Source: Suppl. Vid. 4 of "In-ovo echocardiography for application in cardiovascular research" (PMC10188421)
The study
The authors test whether a commercial small-animal ultrasound system (Vevo 3100, 50 MHz probe) can assess the heart of chicken embryos inside opened, incubated eggs, and challenge the embryos with a drug or with low oxygen.

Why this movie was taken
It belongs to the metoprolol test (a β1-adrenoceptor blocker) at embryonic day 13. Embryos were imaged at baseline and 10 min after 400 µg was pipetted onto the chorioallantoic membrane. File order and the label "2xmeto" suggest this is the post-treatment recording; the meaning of "2x" is not explained. It is a single-panel greyscale B-mode loop showing echo brightness, without dyes. The intended modified five-chamber view covers both ventricles, both atria and the aorta; nothing is labelled in the frames. Depth scale at right: 2-10 mm. The screen shows 1/2X playback and a 1-100 frame counter; real duration is not given. The paper does not explain the green trace and BPM readout, so do not assume they are the embryo's heart rate.

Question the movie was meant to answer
How do the heart chambers look and move over the cardiac cycle in a metoprolol-treated embryo?

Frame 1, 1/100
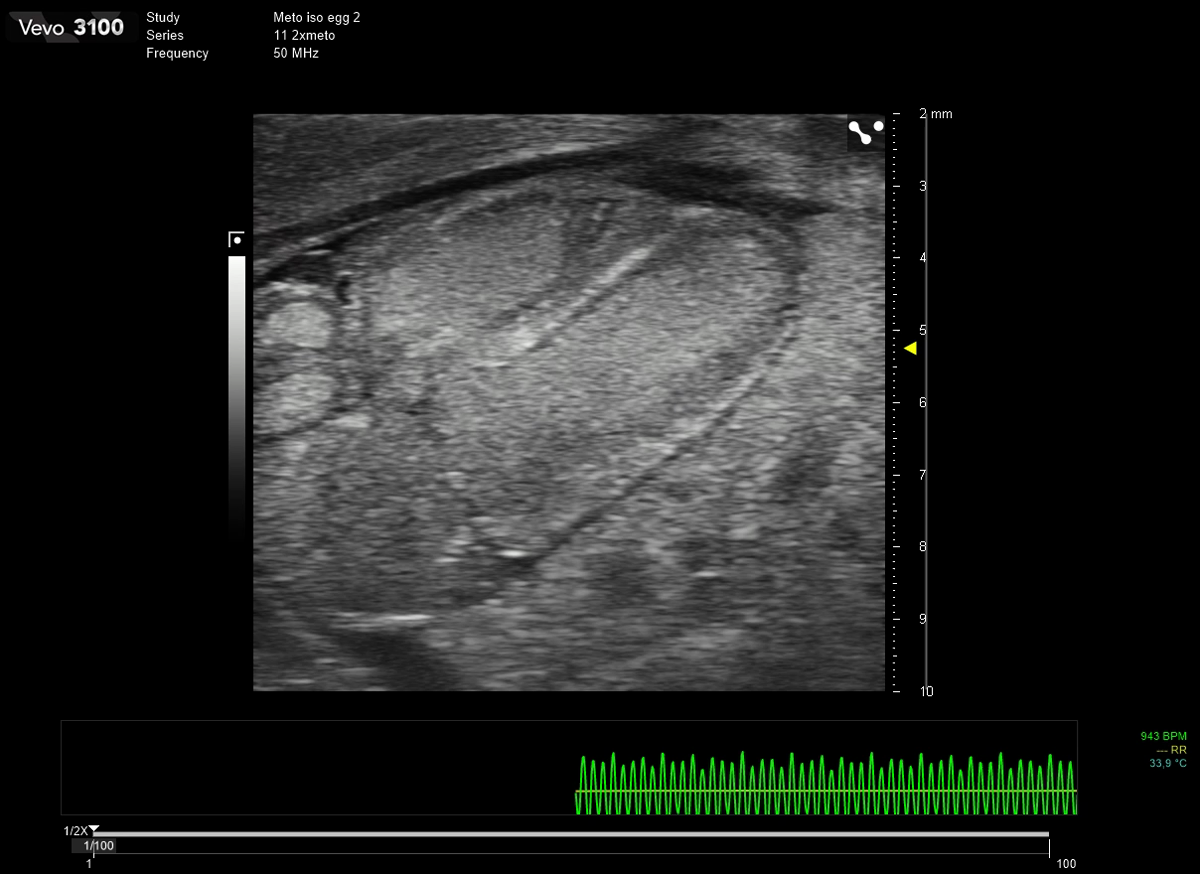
This is the four-chambered heart of a day-13 chicken embryo, which pumps blood through the body and out to the chorioallantoic membrane, where gas is exchanged. Normally pacemaker cells trigger the atria, which top up the ventricles; the ventricles then contract and eject into the great arteries. Before hatching, openings in the atrial septum and the paired ductus arteriosi let blood bypass the lungs. Catecholamines acting on β1-receptors raise cAMP, speeding the pacemaker and increasing calcium entry into the myocytes. Metoprolol should blunt that drive, so a slower or weaker beat is possible, but this loop alone, without its baseline, cannot prove a drug effect.

At this moment the ventricles still hold ample blood but have probably already begun to contract: the presumed interventricular septum, an oblique bright band between two broad, finely speckled cavities, has a thick, bright basal end, and two round, blood-filled profiles beside the base, probably great arteries in cross-section, look well filled. One frame cannot fix the phase. A thin dark wall curves around the presumed apex. The cavities are bright probably because nucleated avian red cells scatter 50 MHz sound strongly. The deeper, dimmer region with short bright echoes may include atrium and valve tissue, but its borders are unclear.

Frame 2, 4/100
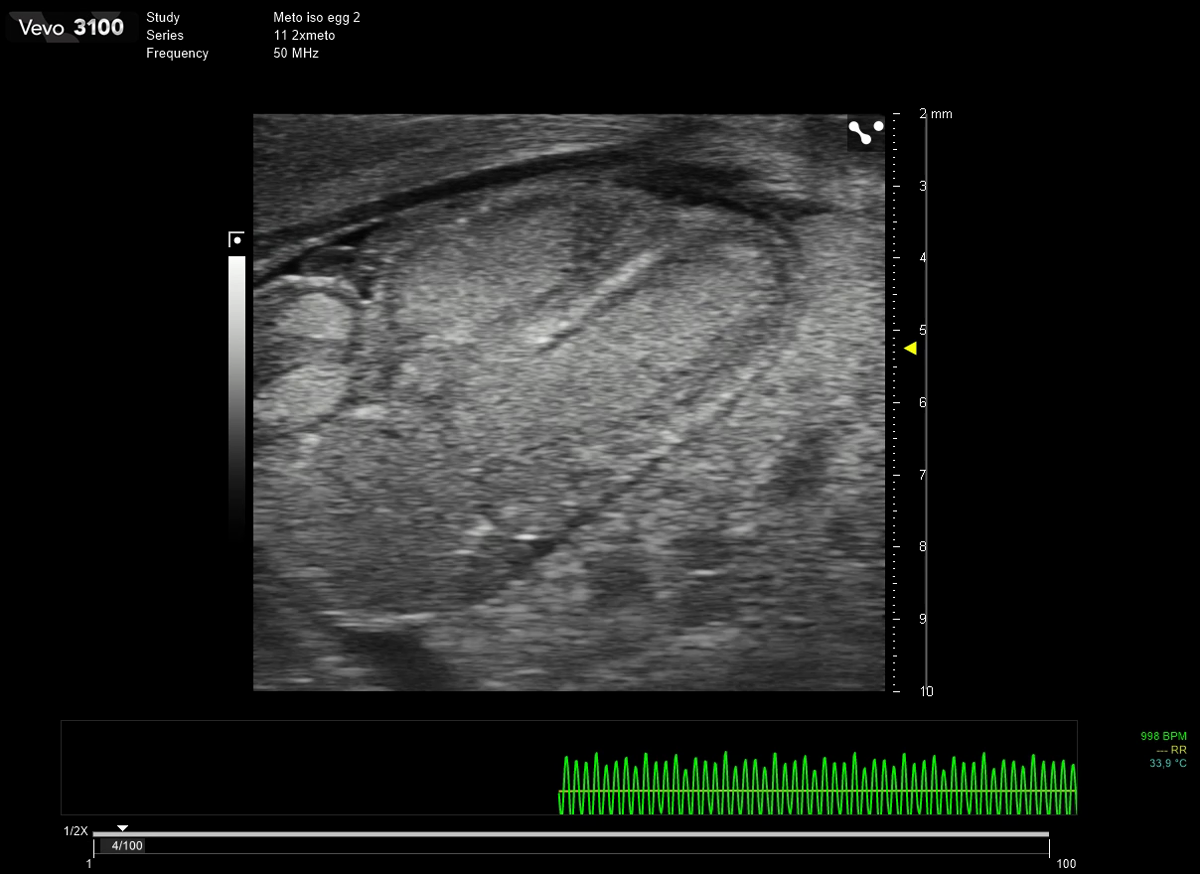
The ventricles are contracting, with contraction probably already under way in the first frame. The base is drawn toward the apex: the presumed great arteries and the short echoes near the presumed atrioventricular junction shift that way by roughly 0.2 mm, while the apex hardly moves, so the heart is shortening along its length. The dark wall around the apex also looks broader, as expected when myocytes shorten and the wall thickens, although the deep side of the heart does not measurably move inward. Both cavities still hold plenty of blood, so emptying has not gone far.

The arterial profiles look larger, which could mean that ejected blood is stretching their elastic walls, but more of each vessel has also moved into view. Underneath, calcium released into the myocytes probably drives actin-myosin shortening; β1-blockade would reduce this calcium rise without abolishing it. Descent of the base can also help draw blood into the atria, although atrial filling is not clear here. Whole-heart or out-of-plane motion may contribute.

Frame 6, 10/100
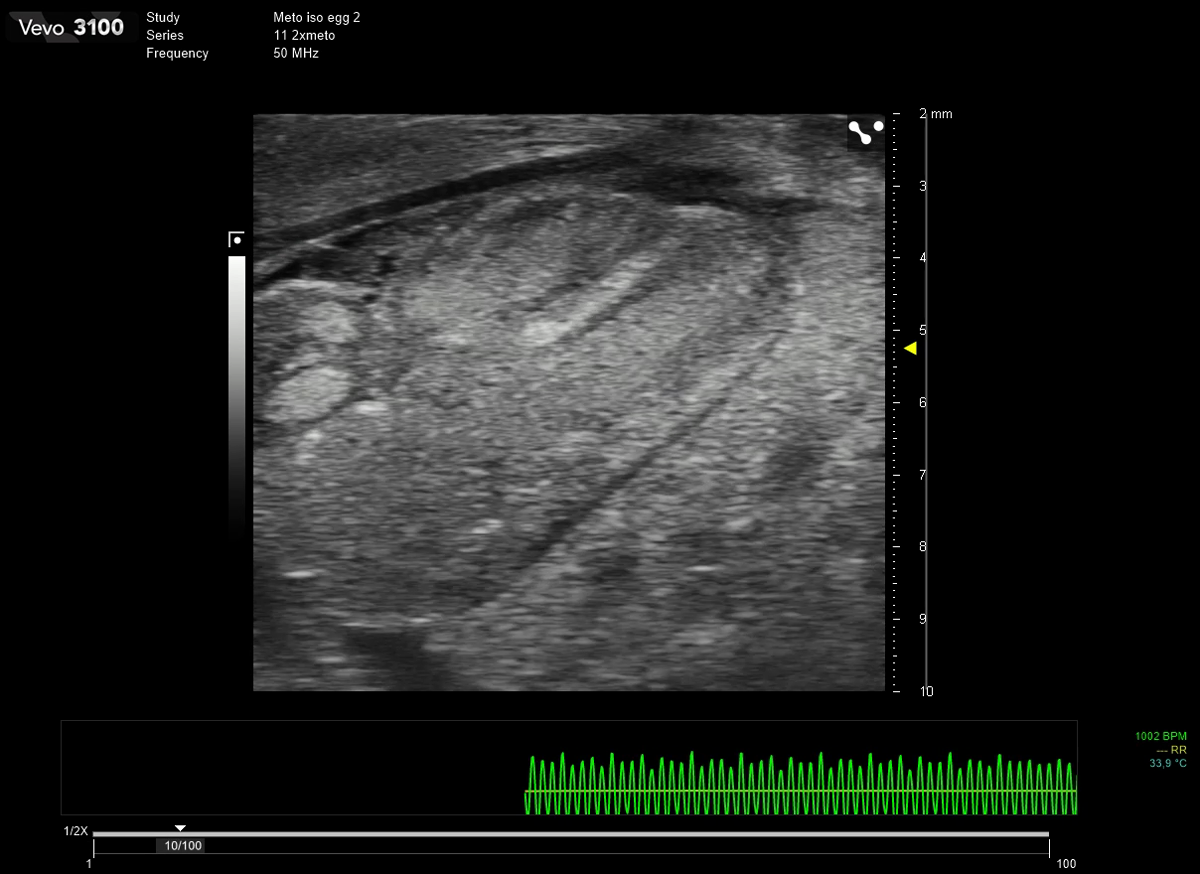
Ventricular contraction probably continues into mid-to-late ejection. The septum now forms a broader, shorter-looking band with a brighter basal end, most of this change arriving by about clock 7. The wall around the apex becomes thicker and less sharply separated from the blood, while dark streaks spread into the superficial ventricle. These changes fit shortening myocytes and trabeculae crowding inward as blood leaves, although both cavities still hold much blood.

The base stays close to its shifted position, so lengthwise shortening has slowed. The presumed arteries first stay broad, then look smaller, especially the shallower one. Elastic recoil as ejection wanes could explain this, but so could the vessels sliding through the imaging plane. The dark line along the deep side grows longer and clearer; it may be partly a pericardial cleft opening as the heart narrows, rather than only ventricular wall. Short bright echoes near the presumed atrioventricular junction fade, but they do not reveal whether a valve is open or closed.

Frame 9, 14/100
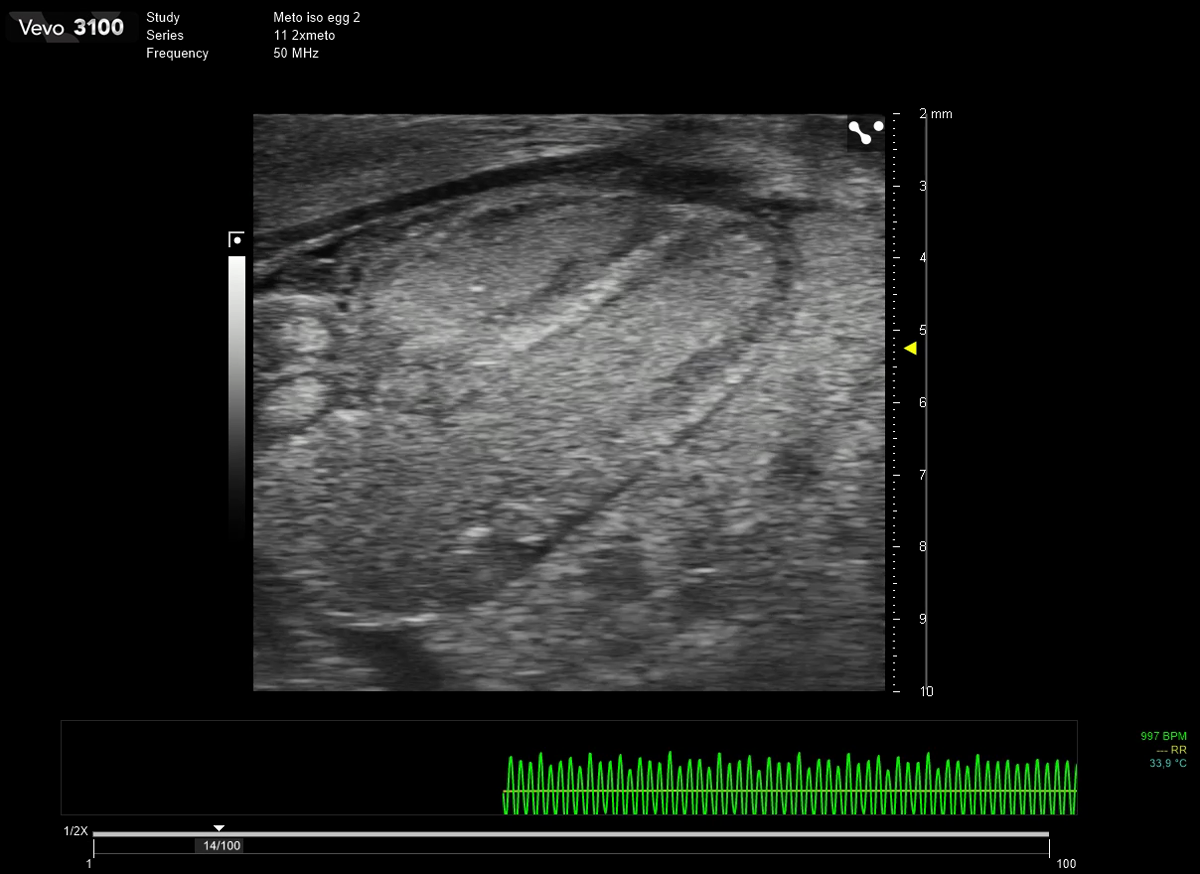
The ventricles have now relaxed and are probably refilling, so systole gave way to early diastole. Both cavities look broader and more evenly filled with speckled blood, the dark streaks in the superficial ventricle retreat, and the wall around the apex becomes a thinner, sharper rim. The septum slims and lengthens toward the base. The presumed arteries move about 0.3 mm away from the apex and appear smaller, as expected if the heart re-lengthens and ejection has ended, although they are also partly leaving view.

The heart still looks contracted at clock 11 but largely re-expanded by 13, with little added by 14, so most of the change is abrupt. Underneath, myocytes probably pump calcium back into the sarcoplasmic reticulum, cross-bridges detach and the compressed walls recoil, lowering pressure so that atrial blood can enter. β1-blockade can slow calcium reuptake, but no slowing can be judged without baseline. Valve opening remains unresolved.

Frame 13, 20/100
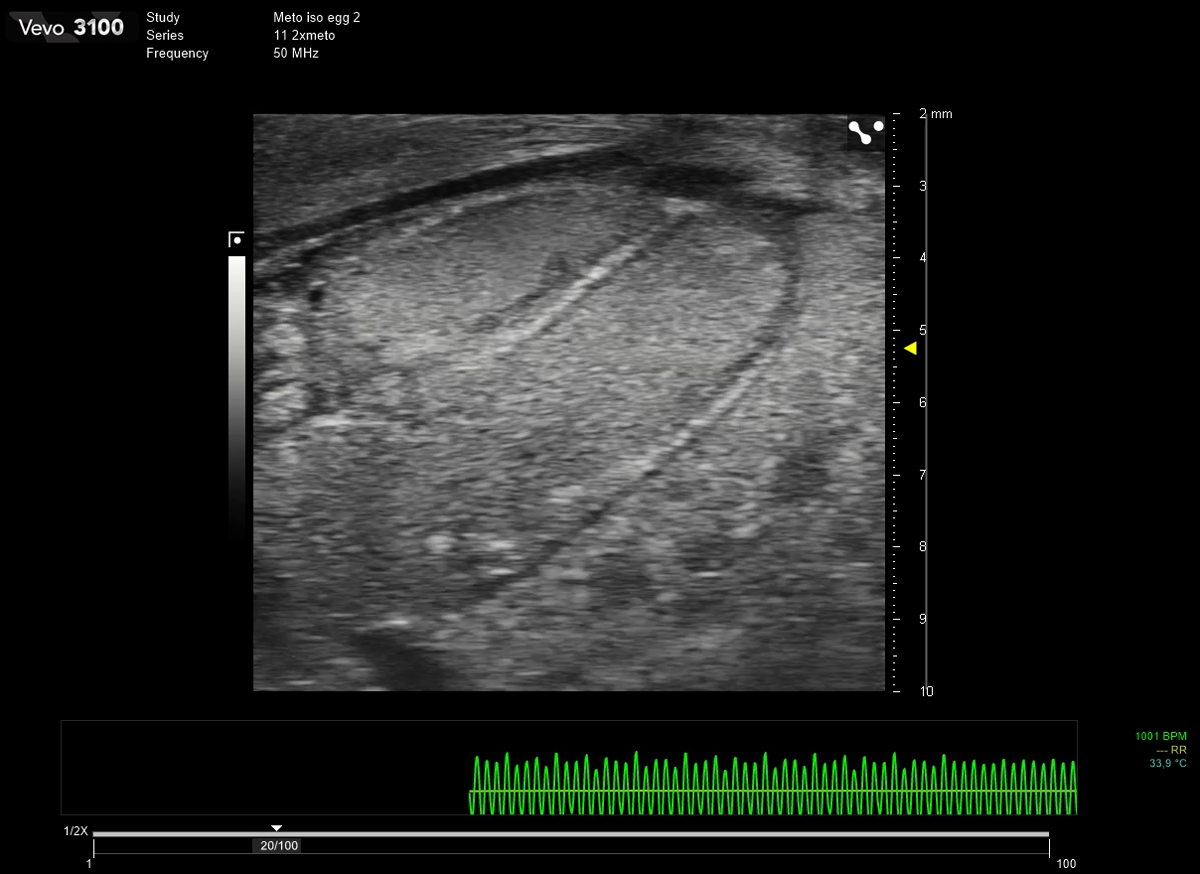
The ventricles keep filling, slowly until about clock 18 and then in a second, quicker step by clock 20. The short bright echoes near the presumed atrioventricular junction barely shift at first, then move roughly 0.3-0.4 mm away from the apex. Meanwhile the superficial ventricle widens toward the base, the septum becomes a thin, sharp line, and the apex hardly moves. The heart is therefore lengthening mainly by moving its base, and the septal muscle looks stretched. The earlier expansion at clock 11-13 was not the end of filling.

The late step probably reflects atrial contraction, which pushes blood into the ventricles while pulling the atrioventricular ring over it. In younger chick embryos, much of ventricular filling depends on this atrial push. A deep bright border, perhaps atrial wall, fades as the step occurs, but atrial shrinkage is not clearly visible, so continued passive filling or out-of-plane motion remains possible. The arterial profiles narrow further, partly because they leave the view.

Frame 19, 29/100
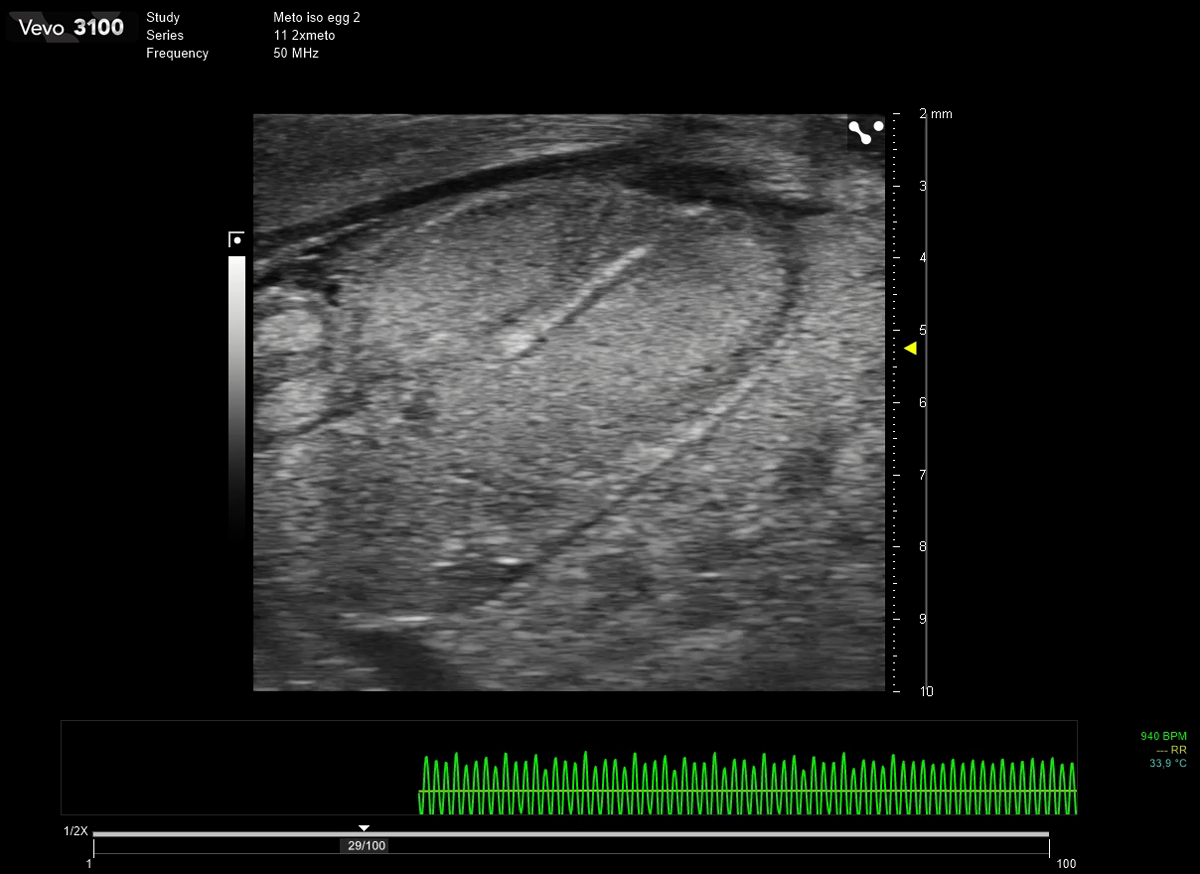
The ventricles first complete the late filling step, pause briefly while full, then begin a second contraction. The short echoes near the presumed atrioventricular junction travel another 0.3-0.5 mm away from the apex by clock 21-23, so the largest part of the probable atrial push falls here. Both cavities then stay broad to about clock 24. The base starts back toward the apex by 26 and moves fastest at 27-29, the junction echoes by 0.4-0.5 mm in all. By clock 29 the bright septal band is shorter, with a thick basal end and a fainter apical end, and muscle near the apex looks darker and more crowded. The presumed arteries become large and round again, probably because ejection fills them, although they also re-enter the view.

Clock 29-30 repeats the state in which the loop opened, so one beat spans roughly 28-29 counter units. The return of contraction supports reading the step as the atrial push: the pause after it fits the conduction delay between atria and ventricles, which β1-blockade can lengthen, though not demonstrably here. The deep border, perhaps atrial wall, sharpens again by about clock 23-24, possibly as the atrium relaxes.

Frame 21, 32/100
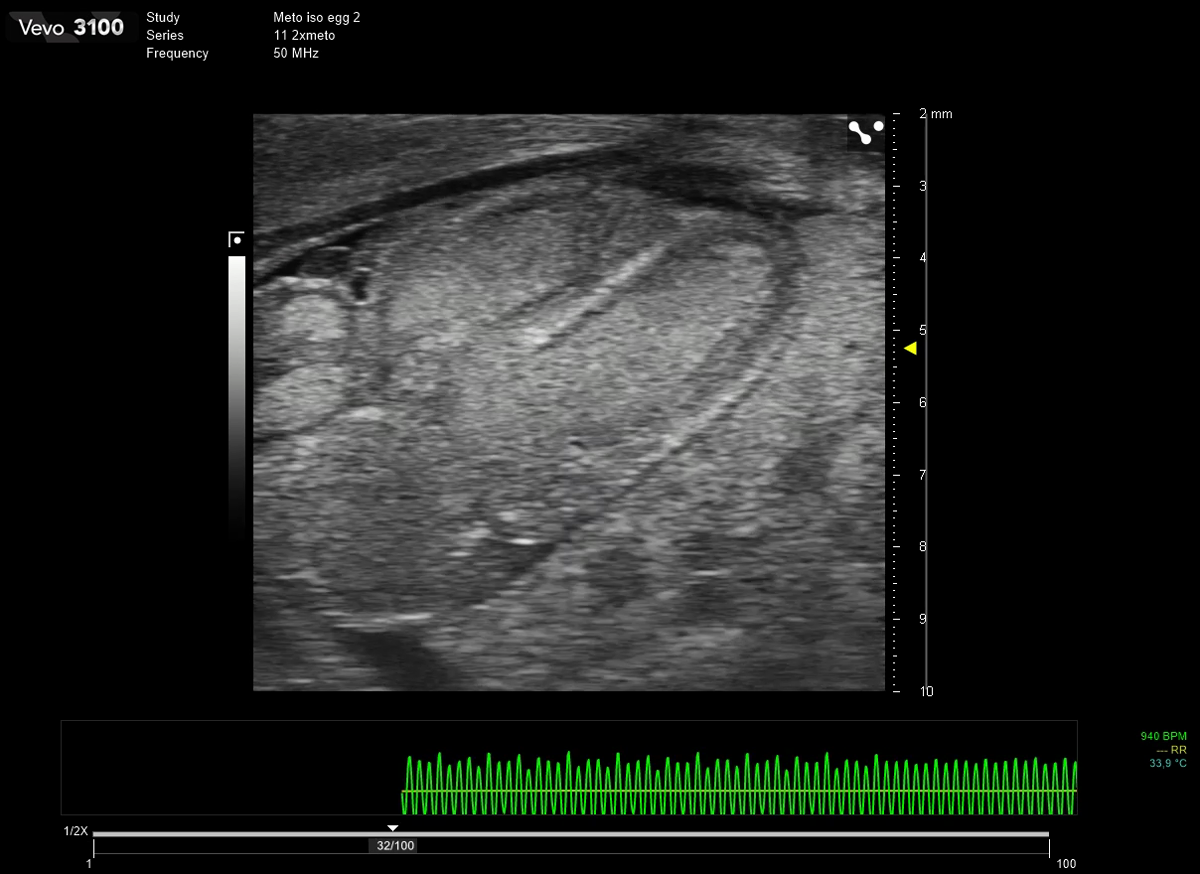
The ventricles are now contracting strongly and probably ejecting. The presumed great arteries and the septum's basal end move about another 0.3 mm toward the apex, and the short echoes near the presumed atrioventricular junction move roughly 0.4 mm. Movement continues past clock 30, so shortening has not yet levelled off. The wall around the apex becomes a broader dark band. The dark layer along the superficial side of the septum stands out again; it was already visible beside the full ventricle at 24-27, so it is probably septal muscle itself rather than crowding caused only by contraction. Both cavities still contain much blood.

The atrial region may be filling at the same time. Its deep bright border stays almost still while the junction echoes draw away, leaving a larger, evenly speckled, rounded area between them. With the atrioventricular valves presumably closed, base descent would enlarge the atria and draw in venous blood, storing it for the next filling. This gives the first support for atrial filling, though tissue sliding through the plane could look similar. The arteries remain large and round, consistent with continuing ejection.

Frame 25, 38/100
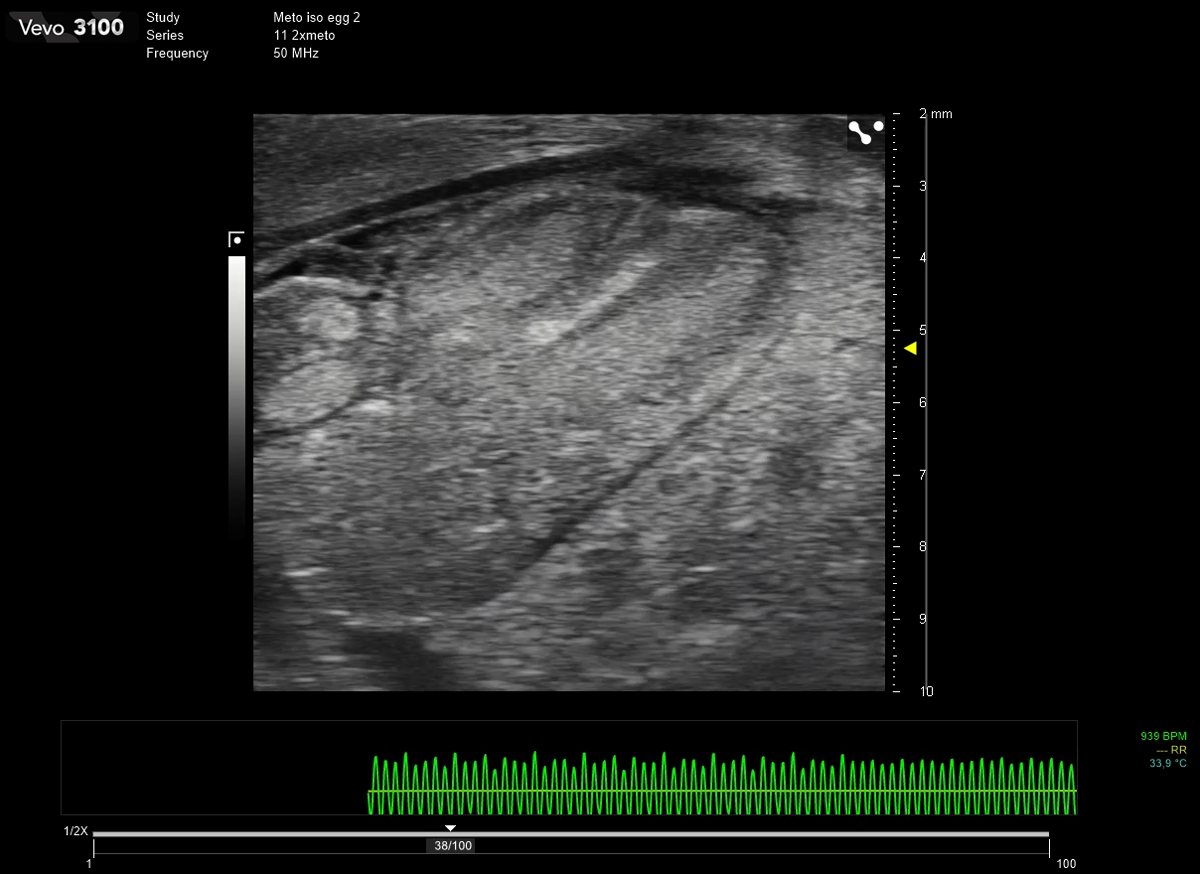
The ventricles reach the end of this contraction, probably late ejection, and have not visibly relaxed. The septum now broadens and shortens slightly, by roughly a tenth or less of its length, while dark, crowded muscle spreads through the superficial ventricle. The base advances only about 0.2 mm more, mostly by clock 35: the myocytes are probably still holding tension but shortening little. A dark line lengthens along the deep side, repeating clock 10 and again fitting a narrowing heart and perhaps a pericardial cleft.

The shallower presumed artery shrinks even though it lies further inside the view, so cropping at the edge cannot explain this. Waning ejection with elastic recoil could, but the deeper vessel stays large, so a different slice through the vessel is equally possible. The junction echoes and deep atrial border fade, leaving further atrial filling unreadable.

